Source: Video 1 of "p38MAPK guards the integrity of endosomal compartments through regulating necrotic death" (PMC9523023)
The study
The authors ask how mouse bone marrow-derived macrophages respond when their endosomes are ruptured by a bacterium (Listeria monocytogenes) or by synthetic chitosan nanoparticles, and which cell death and signalling components are involved. In the nanoparticle experiments, cells are first conditioned for 6 h with a low dose of tunicamycin, an endoplasmic reticulum stressor.

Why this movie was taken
It is one of a pair using macrophages from mice lacking MLKL, the executioner of necroptosis. Here the cells receive tunicamycin alone; the companion movie shows tunicamycin plus nanoparticles. Grey is phase contrast. Red is propidium iodide in the medium, a DNA dye that cannot cross an intact plasma membrane, so it marks cells whose membrane has lost integrity. Single panel, IncuCyte live imaging; printed clock 0:00 to 10:57 (h:min). The text does not say which treatment step 0:00 corresponds to. Scale bar 200 µm; field 0.91 x 0.64 mm.

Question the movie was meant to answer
Does the number of red (membrane-permeable) cells, or the appearance of the cells, change over time in MLKL-deficient macrophages given tunicamycin alone?

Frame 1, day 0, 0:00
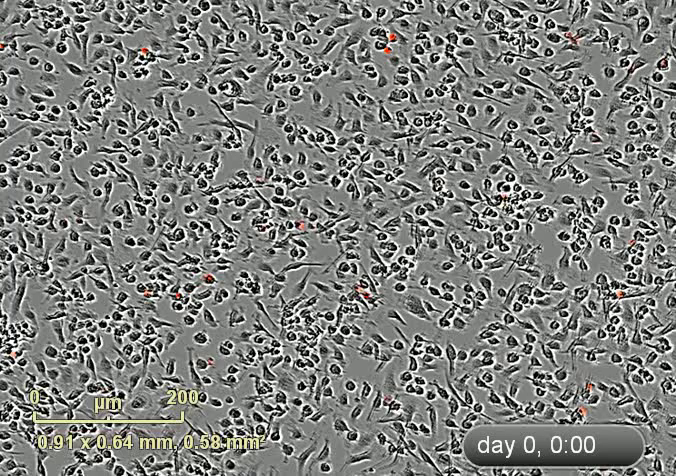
These bone marrow-derived macrophages are adherent phagocytes whose survival depends on an intact plasma membrane and on an endoplasmic reticulum that can fold its load of secreted and membrane proteins. Tunicamycin blocks the first step of N-linked glycosylation, so misfolded glycoproteins accumulate and the unfolded protein response slows translation and raises folding capacity; if that fails, the same pathway can turn toward apoptosis. In necroptosis, RIPK3 phosphorylates MLKL, which then permeabilizes the plasma membrane. These cells lack MLKL, so any lysis must come by another route, such as gasdermin pores or late membrane failure after apoptosis. With no nanoparticles to rupture endosomes, the movie tests how much membrane loss ER stress alone brings.

At 0:00 the population is dense and overwhelmingly intact: of many hundreds of macrophages, only about two dozen spots of propidium iodide are evident, several of them faint. These scattered dead cells or remnants are probably baseline loss from culture and handling, though earlier tunicamycin exposure could contribute, since the clock's zero is not tied to a treatment step. Many cells are spread, spindle-shaped or carry long processes, showing working adhesion and cytoskeleton; others are compact and rounded, some in clusters, yet most of these exclude the dye, so rounding here does not mean lysis.

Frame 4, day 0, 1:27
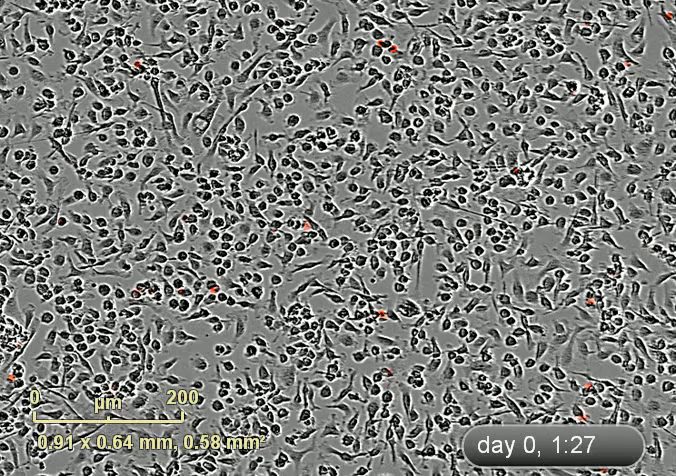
The macrophages stay intact and motile over this hour and a half, with no wave of lysis. Propidium iodide still marks only about two dozen cells or remnants among many hundreds, and small differences between time points are within the flicker of the faint ones. Several marked bodies persist, including the bright pair near the top edge. These shift and turn only slightly, probably nudged by live neighbours, which supports reading them as baseline dead cells.

The living cells, by contrast, rearrange extensively: clusters loosen and re-form, gaps open and close, and spindle-shaped, spread and rounded forms remain mixed. Such crawling needs ATP and actin turnover, so most cells are still energetically competent. Any ER stress is probably still being tolerated, although glycosylation block itself is not visible here. Slow apoptosis would remain dye-negative at first, and engulfment of dead cells could mask a few new deaths, so a stable count does not exclude either.

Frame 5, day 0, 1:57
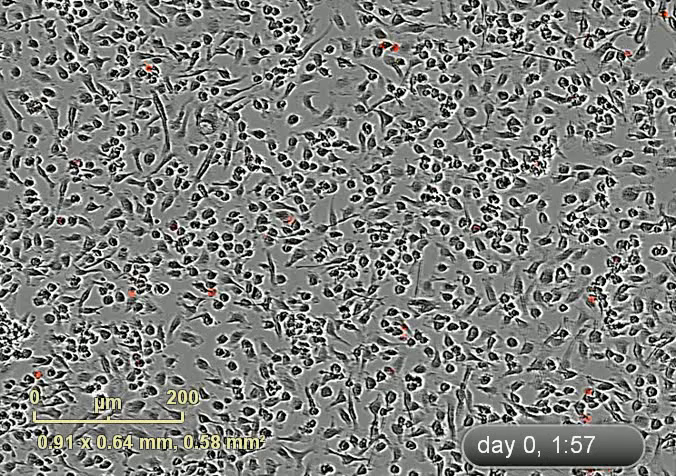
The macrophages continue to crawl and reshape without losing membrane integrity in any appreciable number. Propidium iodide still marks only about two dozen bodies, mostly in places that match earlier ones, so half an hour more brings no detectable rise in lysis. Most rounded cells, single or clustered, still exclude the dye.

Live cells regroup within this half hour, while a few long, spindle-shaped cells hold roughly the same position, so firmly anchored and mobile macrophages coexist. Near them, a large cell with a phase-bright interior changes from elongated to broadly spread but stays dye-negative, probably ordinary remodelling around a vacuole or ingested material.

The earlier note that marked bodies shift only slightly fits the bright pair, but several others, if correctly matched, have moved a cell diameter or more. Live phagocytes may be pushing, carrying or engulfing them, though uptake itself cannot be resolved here.

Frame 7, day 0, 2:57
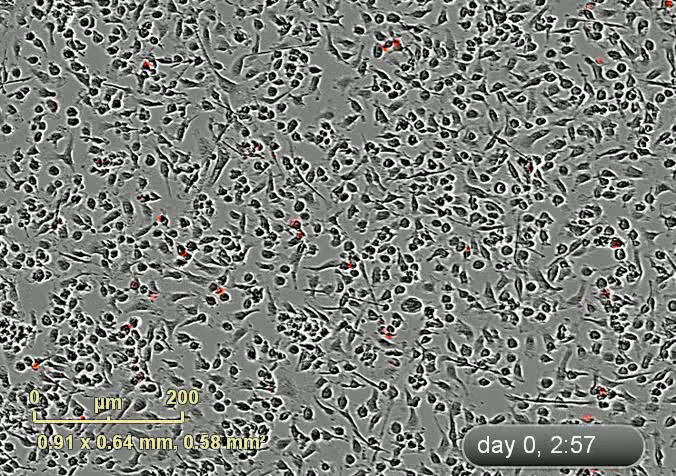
The macrophages still keep their membranes intact as a population, although a few may have become permeable. Propidium iodide now marks roughly thirty bodies instead of about two dozen, too small a rise to separate firmly from faint spots and moving remnants. One candidate, beside a cluster in the upper centre, is not evident at 1:57 but is marked by 2:27 and still at 2:57; it could be a fresh lysis or a dead cell carried in by neighbours. Such isolated losses, without spread to adjacent cells, would fit occasional background death or a slow MLKL-independent route.

Live cells keep reorganizing: a bright-edged cluster around one faintly marked body, right of centre, largely disperses between 2:27 and 2:57, while tight groups lower in the field persist. Below it, what appears to be one large macrophage goes from elongated to a compact oval with a mottled interior, yet excludes the dye. It is probably retracting its adhesions around vacuoles or ingested material, though early apoptosis is possible.

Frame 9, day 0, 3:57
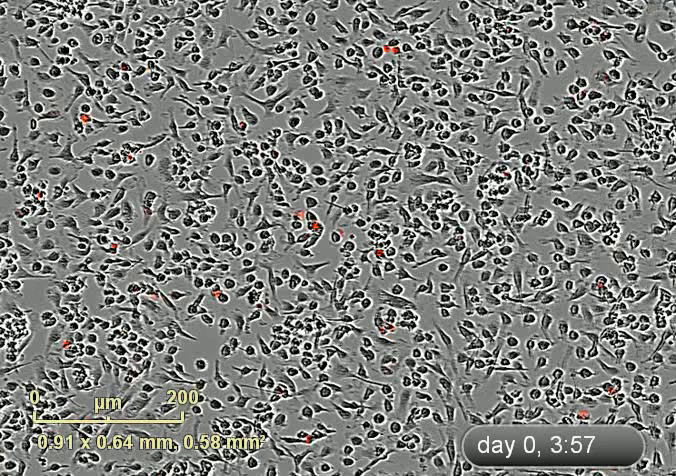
The macrophages keep their membranes intact as a population, and the slight rise suspected at 2:57 has not grown: propidium iodide still marks roughly two to three dozen bodies, many faint. That stable number hides some turnover. One marked body right of centre dims by 3:27 and is no longer evident at 3:57, while brighter ones appear in the upper left and near the lower edge. These could be isolated new lyses or relocated remnants.

Further right, rounded, dye-excluding cells gather over the hour into a tight cluster that holds a small, faintly marked body. Macrophages commonly clear corpses, so this is probably attraction to or handling of dead material, though the clustering may be incidental, and neither uptake nor digestion can be resolved. The large mottled cell noted earlier stays compact at 3:27, then appears elongated again and dye-negative at 3:57 if correctly matched, which favours reversible remodelling over early apoptosis.

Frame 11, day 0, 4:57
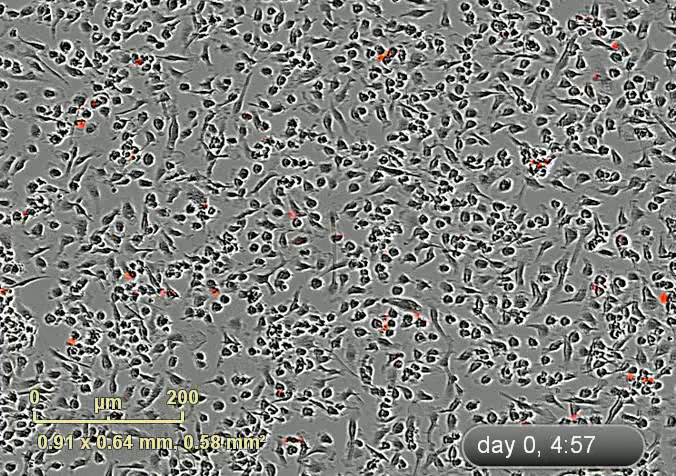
Membrane loss among the macrophages rises modestly over this hour without becoming a wave: propidium iodide marks about 35 bodies, against about 25 at 3:57, and together they cover roughly 1.4 times the area. Slightly softer focus, which spreads each spot, may explain part of this. Hundreds of cells keep crawling and regrouping and exclude the dye. Individual bodies turn over: marked ones near the centre dim to traces by 4:27, and a bright one at the right edge, cut off by the border at 4:27, is fully in view by 4:57, so it may have drifted in rather than newly lysed.

The cluster noted earlier right of centre changes most. By 4:27 its cells form a rosette around a bright marked body, and by 4:57 a tighter knot holds several marked pieces. Phagocytes may be pulling apart and sharing a corpse, which strengthens the clearance reading, but lysis of further cells inside the knot is also possible. Nearby cells stay dye-negative, so permeability is not visibly spreading outward.

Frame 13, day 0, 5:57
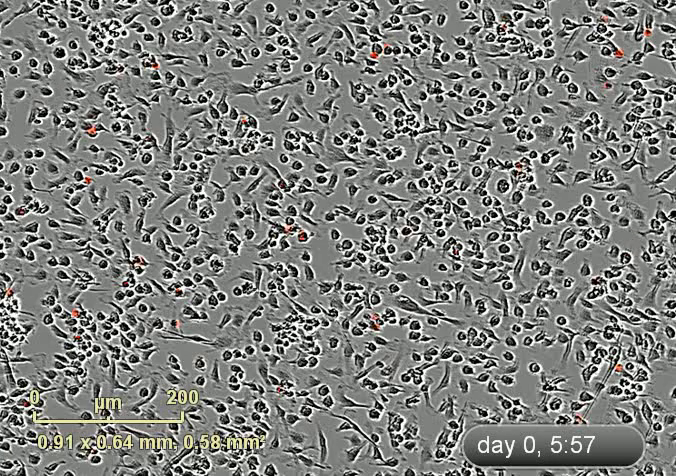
The macrophages pass another hour without a rise in membrane loss: propidium iodide marks roughly two to three dozen bodies, many smaller or dimmer than at 4:57, while the living cells keep crawling and regrouping. If tunicamycin is stressing the ER, that stress is still not visibly reaching the point of lysis.

The knot right of centre now comes apart. It still holds bright marked pieces at 5:27, but by 5:57 its cells have loosened and only faint signal remains, with no spread of dye to its neighbours. This weakens the idea of lysis spreading inside the knot and fits corpse clearance, in which phagocytes break up or carry off dead material, although dispersal of fragments or focus drift could also dim them. The bright body at the right edge has cells pressed against it at 5:27 and is gone by 5:57, either removed or moved out of view.

In the upper left, rounded cells gather into a new tight cluster that excludes the dye, so clustering need not involve a visibly marked corpse.

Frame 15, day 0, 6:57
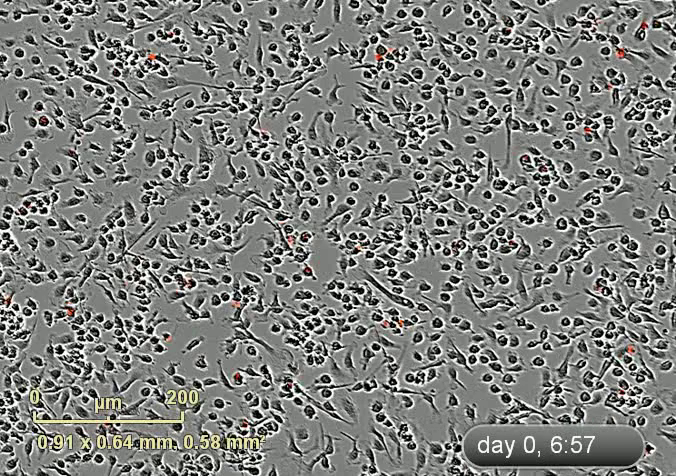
The macrophages go another hour without a rise in membrane loss: propidium iodide still marks roughly two to three dozen bodies among hundreds of crawling, dye-excluding cells. Individual bodies keep turning over. A bright one in the upper left is no longer evident by 6:27, while by 6:57 others stand out toward the right edge and in the lower left. These may be isolated lyses or relocated remnants.

The knot right of centre corrects my last note: its loosening at 5:57 did not complete clearance. By 6:27 rounded cells again ring two brighter marked pieces, and by 6:57 the group has opened and the signal inside is dimmer. Phagocytes are probably handling the same debris repeatedly, although focus could alter its brightness and a new lysis is possible.

The dye-free cluster in the upper left also loosens without becoming permeable, so clustering there is reversible rather than a prelude to lysis. Any ER stress still leaves adhesion and motility working.

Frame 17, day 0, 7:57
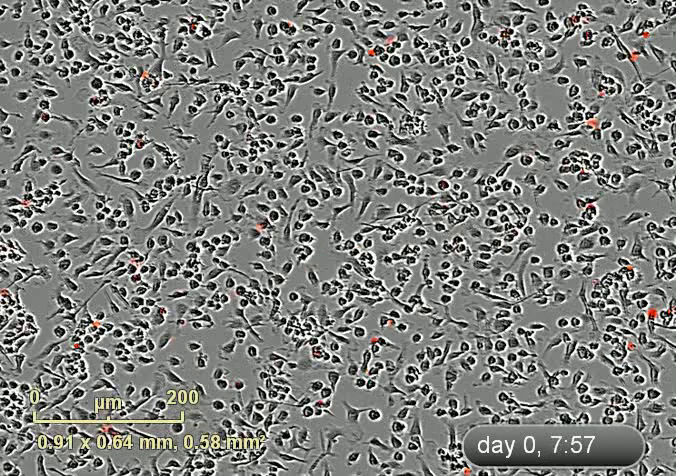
Membrane loss among the macrophages remains sporadic but is somewhat more evident: propidium iodide marks roughly three dozen bodies, only a few more than at 6:57, yet more of them are bright and the marked area is about 1.7 times larger. Part of this may be slightly softer focus. Hundreds of dye-excluding cells keep crawling. The population is also giving up ground: cell-free gaps now take up about 7 to 8% of the field, against about 3% at 0:00, as cells round up, cluster or possibly detach.

One candidate death lies below the knot right of centre, where rounded cells lacked the dye at 6:57; a marked body appears there by 7:27 and persists at 7:57. A larger, brighter one stands near the right edge by 7:57. Either could be a new MLKL-independent lysis or a corpse carried in by phagocytes. Above the knot, a small marked body becomes broader and more diffuse over the hour, perhaps by swelling or lifting out of focus.

The knot itself, if correctly matched, tightens again and shifts a few cell diameters toward the right, ending with less visible marked material. That fits repeated handling of debris by motile phagocytes; its surrounding cells still exclude the dye.

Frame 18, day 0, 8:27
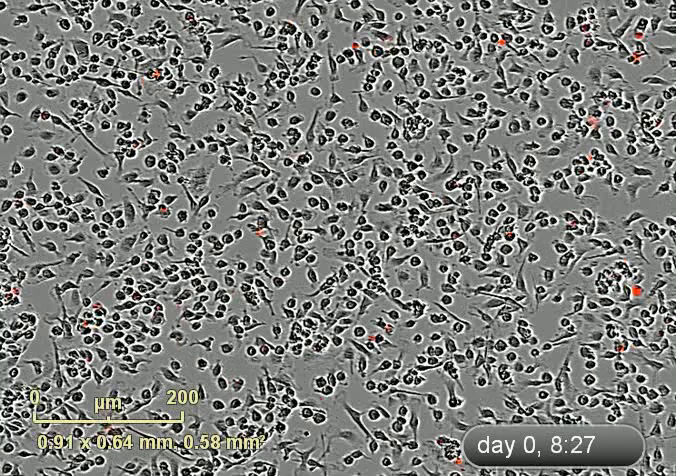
The macrophages continue to crawl and reshape without a rise in membrane loss: propidium iodide marks roughly two to three dozen bodies, no more than at 7:57. The tunicamycin-treated population therefore still shows no accelerating lysis.

Near the right edge, what is probably the same large, bright body lies about 35 µm closer to the neighbouring cluster, whose cells draw into a tight rosette that mostly excludes the dye. Phagocytes may be pulling the corpse toward them, although it could simply be pushed or drift, and uptake is not visible.

In the left half, a pair of marked bodies has probably moved together by about 25 to 30 µm, ending dimmer at the edge of a small group of rounded cells. Passing or handling phagocytes may have shifted them, although new MLKL-independent lyses in that group are possible. Nearby, an elongated, ridged cell appears to give way to a broad, fan-shaped one that excludes the dye. If it is the same cell, it has spread rapidly, which requires working actin and adhesion and argues against it being in late death.

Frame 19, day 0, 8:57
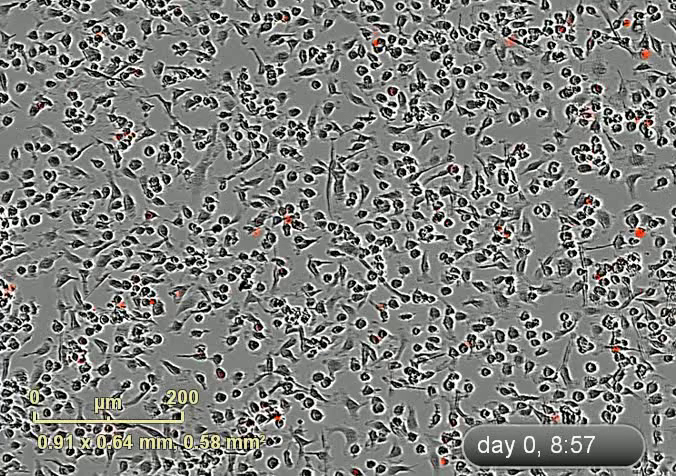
Membrane loss may be edging up among the macrophages, but it remains sporadic: propidium iodide now marks about three to three and a half dozen bodies, up to twice as many as in the equally sharp image at 0:00, among hundreds that exclude it. Several are faint and lie over compact, rounded cells, including one in the upper centre and one in the lower left. These could be early MLKL-independent lyses or intact phagocytes holding dead material, which phase contrast cannot separate.

Near the right edge, the large bright body, if it is the same one, has moved about 65 to 70 µm, once a small shift of the whole field is allowed for, and now lies beside other cells on the far side of the rosette's edge. This weakens my suggestion that the rosette was drawing it in; passing cells or fluid may be moving it. The rosette has opened into a looser, mostly dye-excluding group with a marked body at its edge.

In the left half, the fan-shaped cell appears to have elongated again without taking up dye, so its cytoskeleton probably still works. ER stress alone is still not producing widespread lysis.

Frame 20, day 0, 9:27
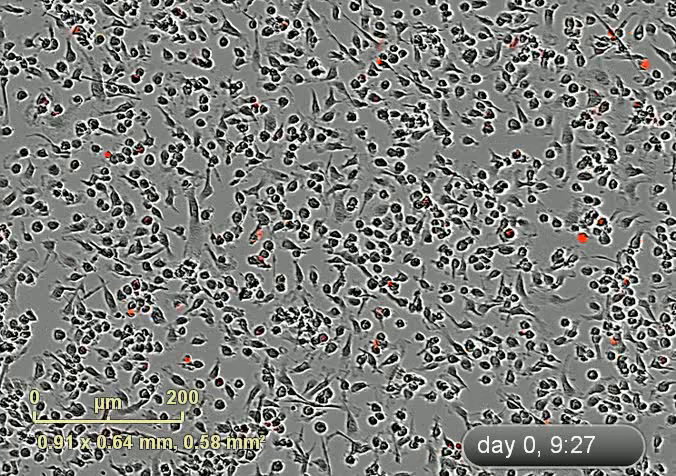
Membrane loss among the macrophages is not accelerating: propidium iodide marks roughly three dozen bodies, close to the number at 8:57, so the possible edging up has not continued. Hundreds of dye-excluding cells keep crawling under any tunicamycin stress.

In the left half, a small group that held several marked pieces now has one bright, compact body at its outer edge and fainter signal inside. The cells have probably sorted or pushed out debris, although a fresh MLKL-independent lysis is possible. Below it, a faintly marked cell has gone from angular to round without brightening, which fits either an intact phagocyte holding dead material or slow membrane failure.

Near the right edge, the large bright body, if the same, has moved about 80 µm away from that edge, roughly at right angles to its previous path, to lie beside a small cluster. Such changes of direction favour a loosely attached corpse pushed or carried by passing cells or fluid over steady uptake.

The ridged, elongated cell, if correctly matched, has shifted and still excludes the dye, consistent with working motility.

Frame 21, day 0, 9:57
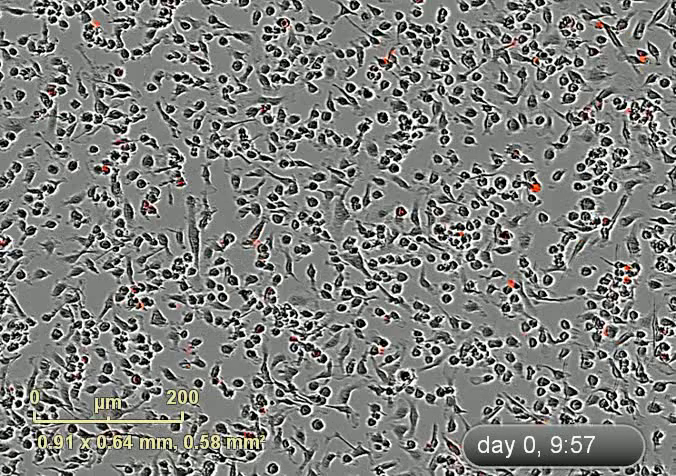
Membrane loss among the macrophages stays sporadic: propidium iodide still marks roughly three dozen bodies, while hundreds of dye-excluding cells crawl and regroup. Tunicamycin alone is still not producing a wave of lysis.

The large bright body has left the small cluster near the right edge. Two bright bodies now lie about 90 and 110 µm away, beside other cells, and either could be it; the other may be a relocated corpse or a new MLKL-independent lysis. This supports a loosely attached corpse over steady uptake by that cluster.

Between them and to the left, rounded cells have gathered into a rosette around one marked body, probably another round of debris handling, and most exclude the dye. Beside it, a round cell with bright signal inside at 9:27 is now only dimly marked. If it is the same cell, it may be a phagocyte degrading or releasing dead material, or a dead cell losing its DNA, although a focus change could also dim it.

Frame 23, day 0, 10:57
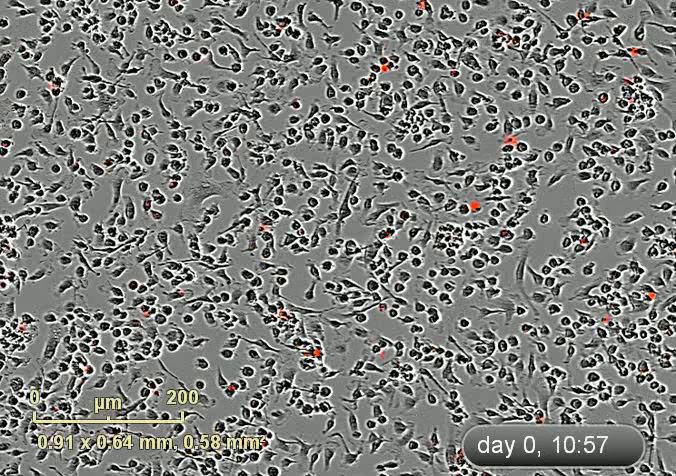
The macrophages reach the end of the movie without a wave of lysis, although propidium iodide now marks nearly forty bodies, against about twenty at 0:00, and the marked area has roughly doubled. Hundreds of dye-excluding cells keep crawling, so MLKL-deficient cells largely tolerate tunicamycin alone over these 11 hours, with a small, gradual gain in marked bodies. Cell-free gaps have widened from about 3% to 8% of the field, by rounding, clustering or some detachment. Slow apoptosis, or new deaths hidden by clearance, is not excluded.

The two bright bodies toward the right edge, if correctly matched, have travelled about 70 and 115 µm in a similar direction, much of it by 10:27. The dimly marked cell near them stays put, so the field has not shifted; passing cells or fluid movement probably carry these loose corpses. That cell shows a brighter spot again, so focus or turning probably dimmed it rather than degradation.

Beside it, the rosette tightens and its marked body is no longer evident, consistent with debris removal, though focus could hide it. Below centre, two brighter bodies stand out around a cluster from 10:27, either isolated lyses or relocated remnants.

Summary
Macrophages survive tunicamycin as long as their unfolded protein response copes with the glycoproteins that can no longer fold, and propidium iodide reports only the final failure, loss of plasma membrane integrity. Without MLKL, lysis must use another route, such as gasdermin pores or late membrane failure after apoptosis. At 0:00 about twenty dye-marked bodies lay among many hundreds of intact cells, probably mostly baseline dead. The number stayed near twenty until 2:27, reached about 35 at 4:57, eased back to about thirty, and was roughly forty from 8:57 to 10:57, with no wave of lysis and no visible spread to neighbours. Individual bodies appeared, moved and vanished, so the count combines possible new deaths with relocation and probable clearance. Throughout, dye-excluding cells crawled, changed shape, and formed and loosened clusters, showing that energy supply, actin and adhesion still worked. Even so, cell-free gaps widened gradually, so the layer became less spread or lost some cells. ER stress itself and caspase activity were never visible.

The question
Membrane-permeable bodies increase slowly, about twofold: from about twenty in the first hour to about forty in the last, with marked area rising from about 0.2% to 0.4% of the field. The rise appears at faint and bright cut-offs and between equally sharp images at 0:00 and 8:57, so focus does not explain all of it; some bodies are fragments or drifted in, so it is not a count of new deaths. Appearance also changes: cell-free gaps grow from about 3% to 8% of the field, through rounding, clustering or detachment, while spread, spindle-shaped and rounded forms persist. The great majority of cells still exclude the dye. In the companion movie with nanoparticles, which starts from a similar state, marked area rises from about 0.3% to 7.6% and gaps reach about 17%, so mass lysis there does not need MLKL and is not produced by tunicamycin alone. Without untreated cells, the small rise and the gaps cannot be assigned to tunicamycin rather than culture time; without wild-type cells, the effect of MLKL loss is untested, and 0:00 is not tied to a treatment step.

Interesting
First, macrophages repeatedly gather around dye-marked bodies, as in the knot right of centre between 3:57 and 7:57, which tightened and loosened more than once. This could be shared handling of corpses; bone marrow-derived macrophages are known to consume their own dead and keep what they cannot digest (PMC6571464). Confidence is moderate, because dye-free clusters also form. Tracking cells around added labelled corpses, with or without blocking phosphatidylserine recognition, would test it.

Second, faint dye signal lies over compact, rounded cells at 8:57, and one such cell right of centre was marked, dimmed at 9:57 and showed a brighter spot again at 10:57 without moving far. These may be intact phagocytes holding dead material, so red counts could overstate lysis; confidence is low. Confocal imaging with a cytosolic live-cell dye and a lysosomal marker would separate the two.

Third, the gaps between cells widen steadily while few cells take up dye. Cells may be retracting or detaching before or without lysis; blocked glycosylation of adhesion receptors is one possible cause, but ordinary regrouping could do the same. Confidence in the widening is high, in its cause low. Labelled nuclei, counted alongside spread area with and without tunicamycin, would separate shrinkage from loss.

